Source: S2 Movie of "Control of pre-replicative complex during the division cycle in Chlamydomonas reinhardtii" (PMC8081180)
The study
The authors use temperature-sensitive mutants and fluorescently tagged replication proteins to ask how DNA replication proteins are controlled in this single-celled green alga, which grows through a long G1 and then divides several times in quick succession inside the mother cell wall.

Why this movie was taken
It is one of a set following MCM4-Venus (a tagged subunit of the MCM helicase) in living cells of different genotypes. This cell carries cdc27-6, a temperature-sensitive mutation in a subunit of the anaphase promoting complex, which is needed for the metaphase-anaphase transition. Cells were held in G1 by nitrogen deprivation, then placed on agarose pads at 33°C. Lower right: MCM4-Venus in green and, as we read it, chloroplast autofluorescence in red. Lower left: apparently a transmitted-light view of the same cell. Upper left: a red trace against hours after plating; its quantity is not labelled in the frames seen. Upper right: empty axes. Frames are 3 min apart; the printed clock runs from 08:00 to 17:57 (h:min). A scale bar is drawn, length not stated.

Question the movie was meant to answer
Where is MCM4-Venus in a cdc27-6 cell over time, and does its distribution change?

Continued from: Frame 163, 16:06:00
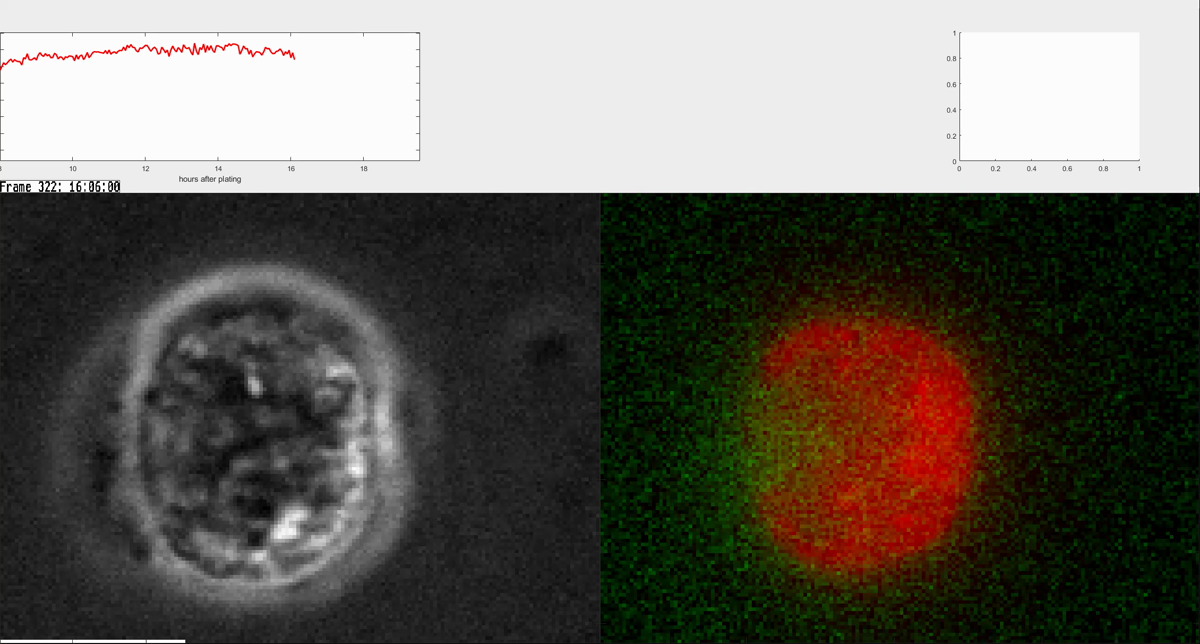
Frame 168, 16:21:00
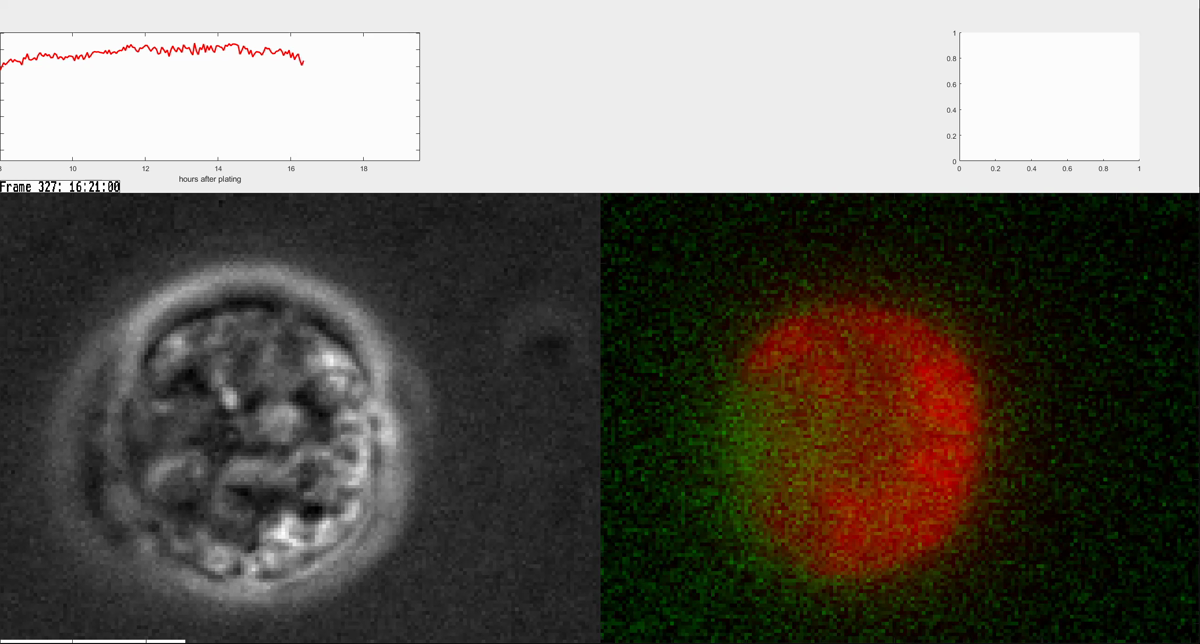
The arrested cell's chlorophyll signal drops abruptly as its contents and surface are rearranged, but it still does not divide. By 16:18 the bright chlorophyll level is more than a tenth lower than at 16:12, and the chloroplast occupies a slightly larger area. Between 16:06 and 16:12 the flat nuclear-side face loses its sharp edge, pale cytoplasm appears in the space between it and the wall, and a dark crescent opens under the wall at one end. The long-stationary central granule also shifts toward the nuclear side. A partial roll or a new optical level through the cell explains these together; real loss of chlorophyll or a thinner, more spread chloroplast is also possible.

Curved bands now outline lobes across the half of the cell away from the crescent. They are probably folded chloroplast or vacuole margins, since cleavage needs APC function; none separates a daughter.

MCM4-Venus starts to broaden, its haze reaching further across the cell by 16:21. This fits a freely spread cytoplasmic pool and gives no sign of nuclear return.

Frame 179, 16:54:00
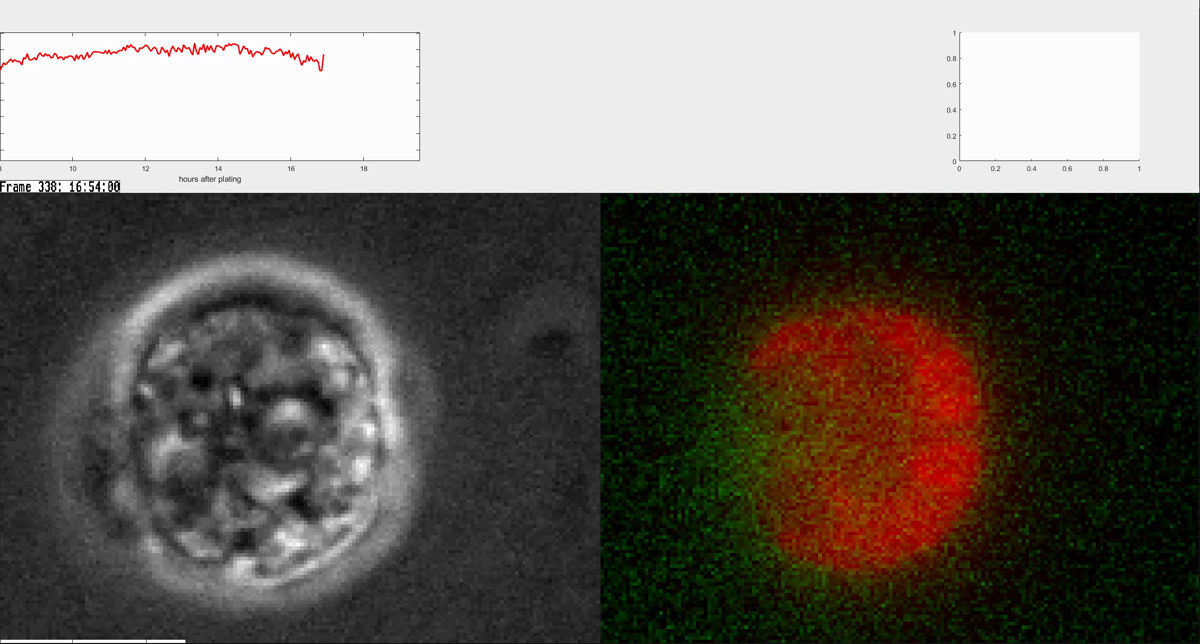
The arrested cell spreads MCM4 still more widely, the opposite of nuclear return. The MCM4-Venus haze widens by nearly a fifth between 16:21 and 16:36 while its peak dims, and it stays broad to 16:54, about eight hours after release. Its total signal does not fall. A cytoplasmic pool redistributing as the contents shift would do this, although a changed optical level may contribute.

The cleft at the chloroplast base shows clearly again by 16:36, and at 16:54 it separates two bright chloroplast lobes, with the cup continuous behind it. Its indentation was present throughout, so the clearer lobes need not mean a new constriction. In the study's other cdc27-6 movie, of Ble-GFP, the chloroplast also comes to form two bright lobes without the cell dividing, which suggests that chloroplast constriction can proceed during this arrest.

The curved bands seen at 16:21 do not mature into cleavage membranes. From about 16:33 they give way to a rounded body with bright margins deep in the cell, perhaps the pyrenoid with its starch or a vacuole.

The nuclear-side face regains its edge by 16:33, blurs outward at 16:48 with a stronger dark crescent under the wall, and is back by 16:54. The bulge and crescent I read as surface rearrangement at 16:21 were therefore probably mostly focus or a slight tilt.

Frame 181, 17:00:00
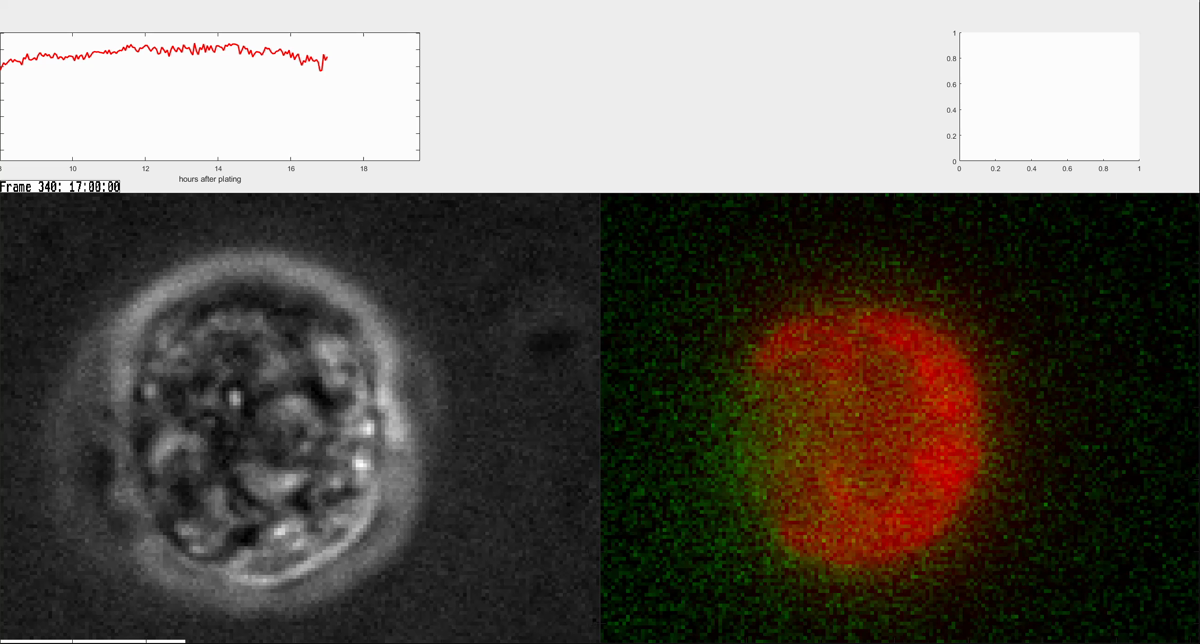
The cell does not change measurably in these six minutes: it stays undivided, with its chloroplast cleft in place. The two bright lobes flanking the cleft look closer to merging at 17:00, but the rim between them is still about 16% dimmer and the indentation remains, so the constriction has not been released. The central granule and the granules at the base hold their positions, so a large turn is unlikely.

By 17:00 the chlorophyll signal shows a rounded, dimmer area bordered by a brighter rim, roughly where the rounded body lies in transmitted light. A body poor in chlorophyll but enclosed by chloroplast fits the pyrenoid better than a daughter nucleus, though a vacuole remains possible.

MCM4-Venus is still a broad haze, strongest at the chloroplast mouth, with no compact patch, and nothing suggests mitotic exit.

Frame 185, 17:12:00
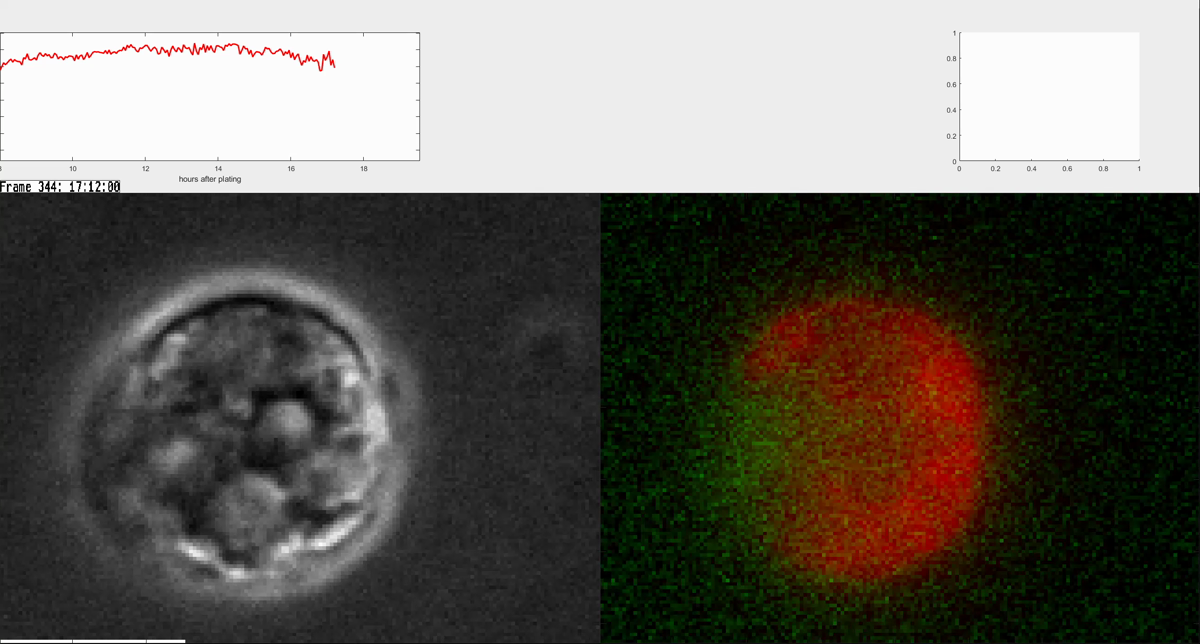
The cell remains undivided with MCM4 out of the nucleus, and most of what changes is probably a different optical level through the same arrested cell. A dark crescent opens under the wall at one end from 17:03 and stands out by 17:06, then at 17:12 the nuclear-side face blurs outward and the central granule fades. This combination also appeared around 16:12-16:21 and 16:48 and reversed, so focus or a slight tilt explains it better than lasting withdrawal of the protoplast.

The two chloroplast lobes stay distinct through 17:12, with the cleft between them unchanged, so this constriction outlasts the optical shifts.

Two separate round bodies are clear by 17:12, one near the cell centre and one nearer the end opposite the crescent. My single pyrenoid-like body may therefore have been parts of two structures; vacuoles are possible, and neither carries concentrated MCM4-Venus. The MCM4 haze is clearer at the chloroplast mouth but still diffuse, with no sign of mitotic exit.

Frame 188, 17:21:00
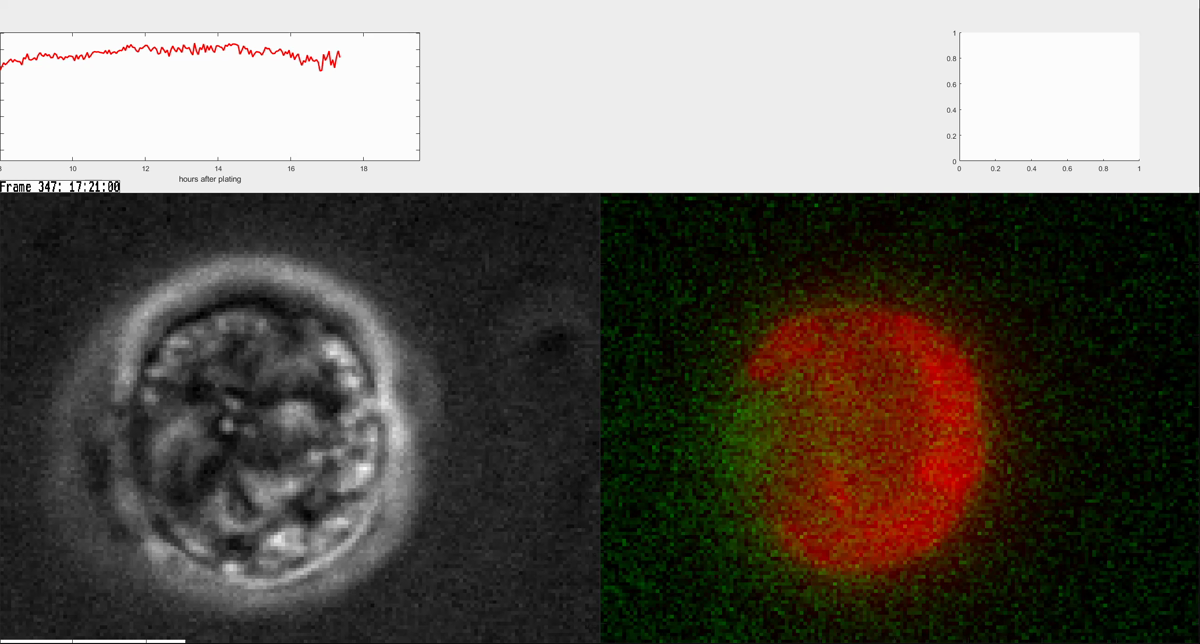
The cell stays undivided, and its apparent withdrawal from the wall is mostly recovery from the different optical level at 17:12. The dark gap at one end widens from 17:12 to 17:21, but only back to a width already seen at 17:00, and a second fine contour appears inside the wall along the chloroplast base. The nuclear-side face regains a sharp edge, set well in from the wall. The chlorophyll-bearing area stays within 2% of its value at 17:12, so there is no sign of the protoplast shrinking.

The round body near the far end becomes irregular and wedge-like while the central one broadens, so neither looks like a stable daughter nucleus. Several granules near the cell centre become distinct, and the cleft at the base is still present without becoming a furrow.

MCM4-Venus remains a haze at the chloroplast mouth. It is slightly narrower by 17:21 but its peak does not brighten, so this is not nuclear import.

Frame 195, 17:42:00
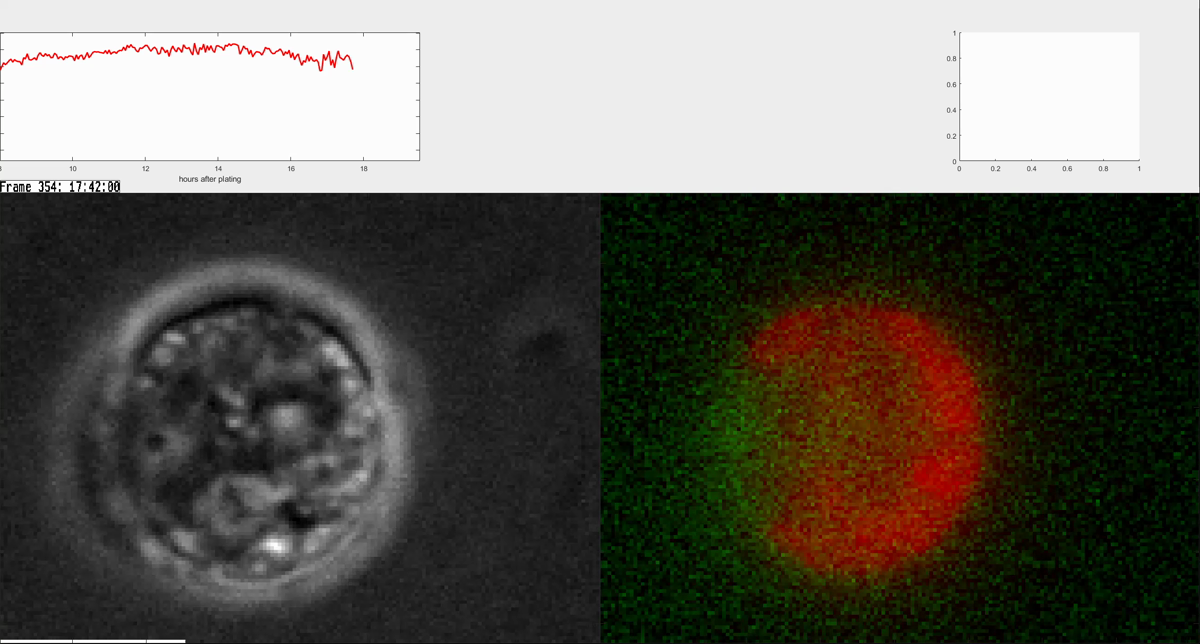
The arrested cell rearranges its cytoplasm without dividing. The gap at one end persists to 17:42 without widening, the fine contour along the chloroplast base fades, and the chlorophyll-bearing area is no smaller. The chlorophyll signal itself drops by roughly a tenth between 17:33 and 17:42, which could be real loss of pigment fluorescence in a long-arrested cell or another change of optical level.

On the nuclear side, the sharp face blurs outward again, and a small dark spot in a paler zone appears by 17:30 and lasts to 17:42. It could be a vacuole. A nucleolus in a re-forming nucleus might look similar, but MCM4-Venus does not concentrate there. The wedge-like body deeper in the cell becomes lobed and ring-like while the central one stays rounded, more like vacuoles or chloroplast structures than daughters.

The MCM4 haze spreads outward again at the chloroplast mouth, so its earlier narrowing was not the start of nuclear import. Nine hours after release, nothing visible indicates mitotic exit.

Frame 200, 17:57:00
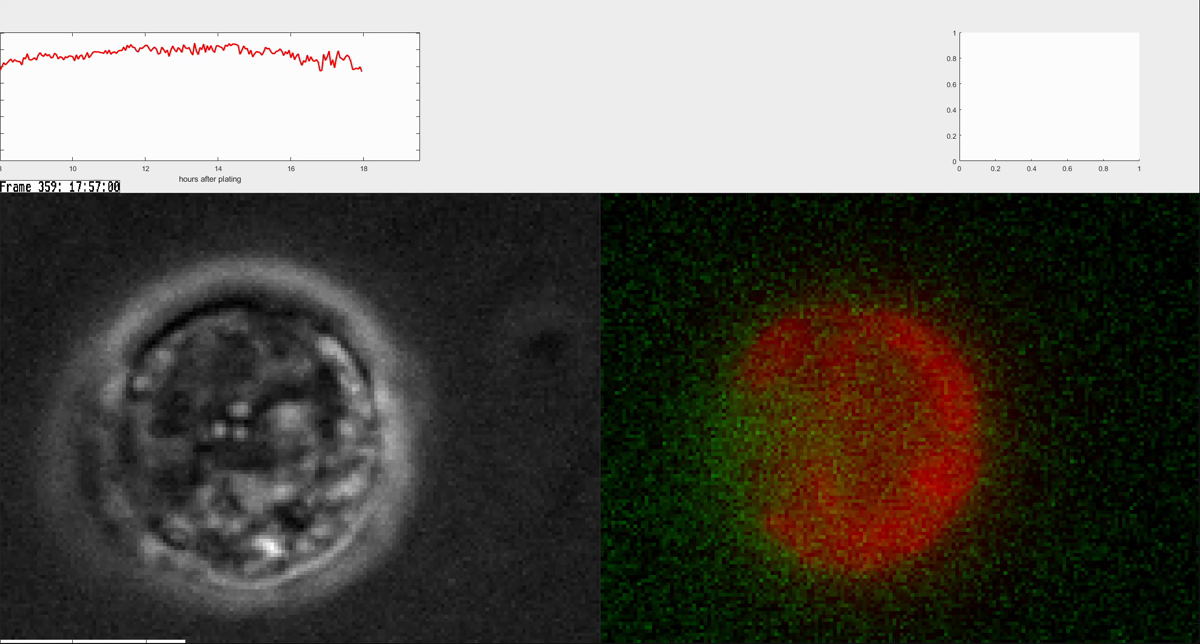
The cell ends the movie undivided, with MCM4 still dispersed. MCM4-Venus shifts slightly within the chloroplast mouth but forms no compact patch, so its nuclear pool was lost once, by 08:45, and did not recover in over nine hours. The summed MCM4 signal is still no lower than before release, so the protein has not simply been lost. This supports a requirement for APC-driven mitotic exit for nuclear return; in the study's wild-type movie MCM4 re-concentrates in daughter nuclei within minutes. One cell without a mitotic marker, and possibly in declining health, leaves that short of proof.

The cytoplasm remains mobile. Small granules near the cell centre regroup from a cluster at 17:42 into separate bright points by 17:54-17:57, while the round body beside them stays put. Local motion, by motors or diffusion, explains this better than a turn of the whole cell.

On the nuclear side, the dark spot gives way to a pale streak at 17:45-17:51, returns at 17:54 and is gone at 17:57. It was therefore not the lasting structure I described, and a mobile vacuole or focus-dependent feature is likelier than a re-forming nucleus.

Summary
MCM helicase is loaded at replication origins. In dividing Chlamydomonas, other work shows that MCM4 stays nuclear except for a brief release at each mitosis. The APC drives anaphase and mitotic exit, and cdc27-6 should disable it at 33°C. From 08:00 to 08:42, the cell kept MCM4-Venus in one compact patch in the chloroplast hollow, presumably the nucleus. By 08:45 the patch had dispersed into a haze that persisted to 17:57 and broadened further after about 16:20. The summed MCM4 signal did not fall. The cell never divided, although its chloroplast's projected area grew by about a quarter between 08:00 and 11:00. A cleft at the chloroplast base began about 09:00, was well formed by 09:30 and stayed at the same place to the end, varying in clarity but never splitting the chloroplast. Internal streaks came and went (about 09:54-11:12 and 14:39-16:06) without becoming a furrow. From about 16:12 chlorophyll signal dropped and appearance changed more often, partly through focus shifts. The simplest reading is entry into mitosis followed by prolonged arrest. Published cdc27-6 cells hold a spindle for hours and form no cleavage furrow (PMC9448001). Mitotic state itself was not marked here.

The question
Largely answered for this cell. The nuclear pool of MCM4-Venus was lost once: compact and probably nuclear to 08:42, diffuse from 08:45 onward. The haze at 11:48, 15:30, 17:00 and 17:57 shows no re-formed patch for more than nine hours. In the study's wild-type movie the fading lasts only a frame or two before MCM4 is back in nuclei, and in its cdk1-1 and cycb-5 movies MCM4 stays in a compact pool for hours. MCM4 release therefore appears not to need full APC function, whereas nuclear return probably needs APC-driven anaphase or mitotic exit, and neither long arrest nor MCM4 loss explains the missing pool. Limits remain: there is no DNA, nuclear-envelope or spindle marker, so compartments are inferred; chlorophyll overlaps the signal; and this is one cell.

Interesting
1. The cleft at the chloroplast base persists for over eight hours without cell cleavage. The study's Ble-GFP cdc27-6 cell also ends with two bright chloroplast lobes in an undivided cell. Chloroplast constriction might therefore start, and stall, independently of APC-driven cytokinesis. I am confident the cleft persists, less sure that it is chloroplast division rather than an indented cell surface. Z-stacks with FtsZ, tubulin and membrane markers would separate these.

2. MCM4's patch disperses mainly within one 3-minute interval (08:42-08:45), suggesting a switch. In the companion cdc27-6 movie Ble-GFP, which also starts as a compact pool, disperses abruptly and stays dispersed. A general change in nuclear permeability or import is therefore likelier than export specific to MCM, though the mechanism is still a guess. Faster imaging with an envelope marker and a nuclear reporter in the same cell would test it.

3. The unlabelled red trace closely follows the cell's total chlorophyll signal (correlation 0.95). It rises until about 14 h as the chloroplast enlarges, then becomes erratic and falls after about 16 h. A similar trace falls late in the cycb-5 movie too, so the decline is not peculiar to APC loss. Declining health after long arrest is possible, but focus shifts contribute. Viability dyes and return to permissive temperature would test it.

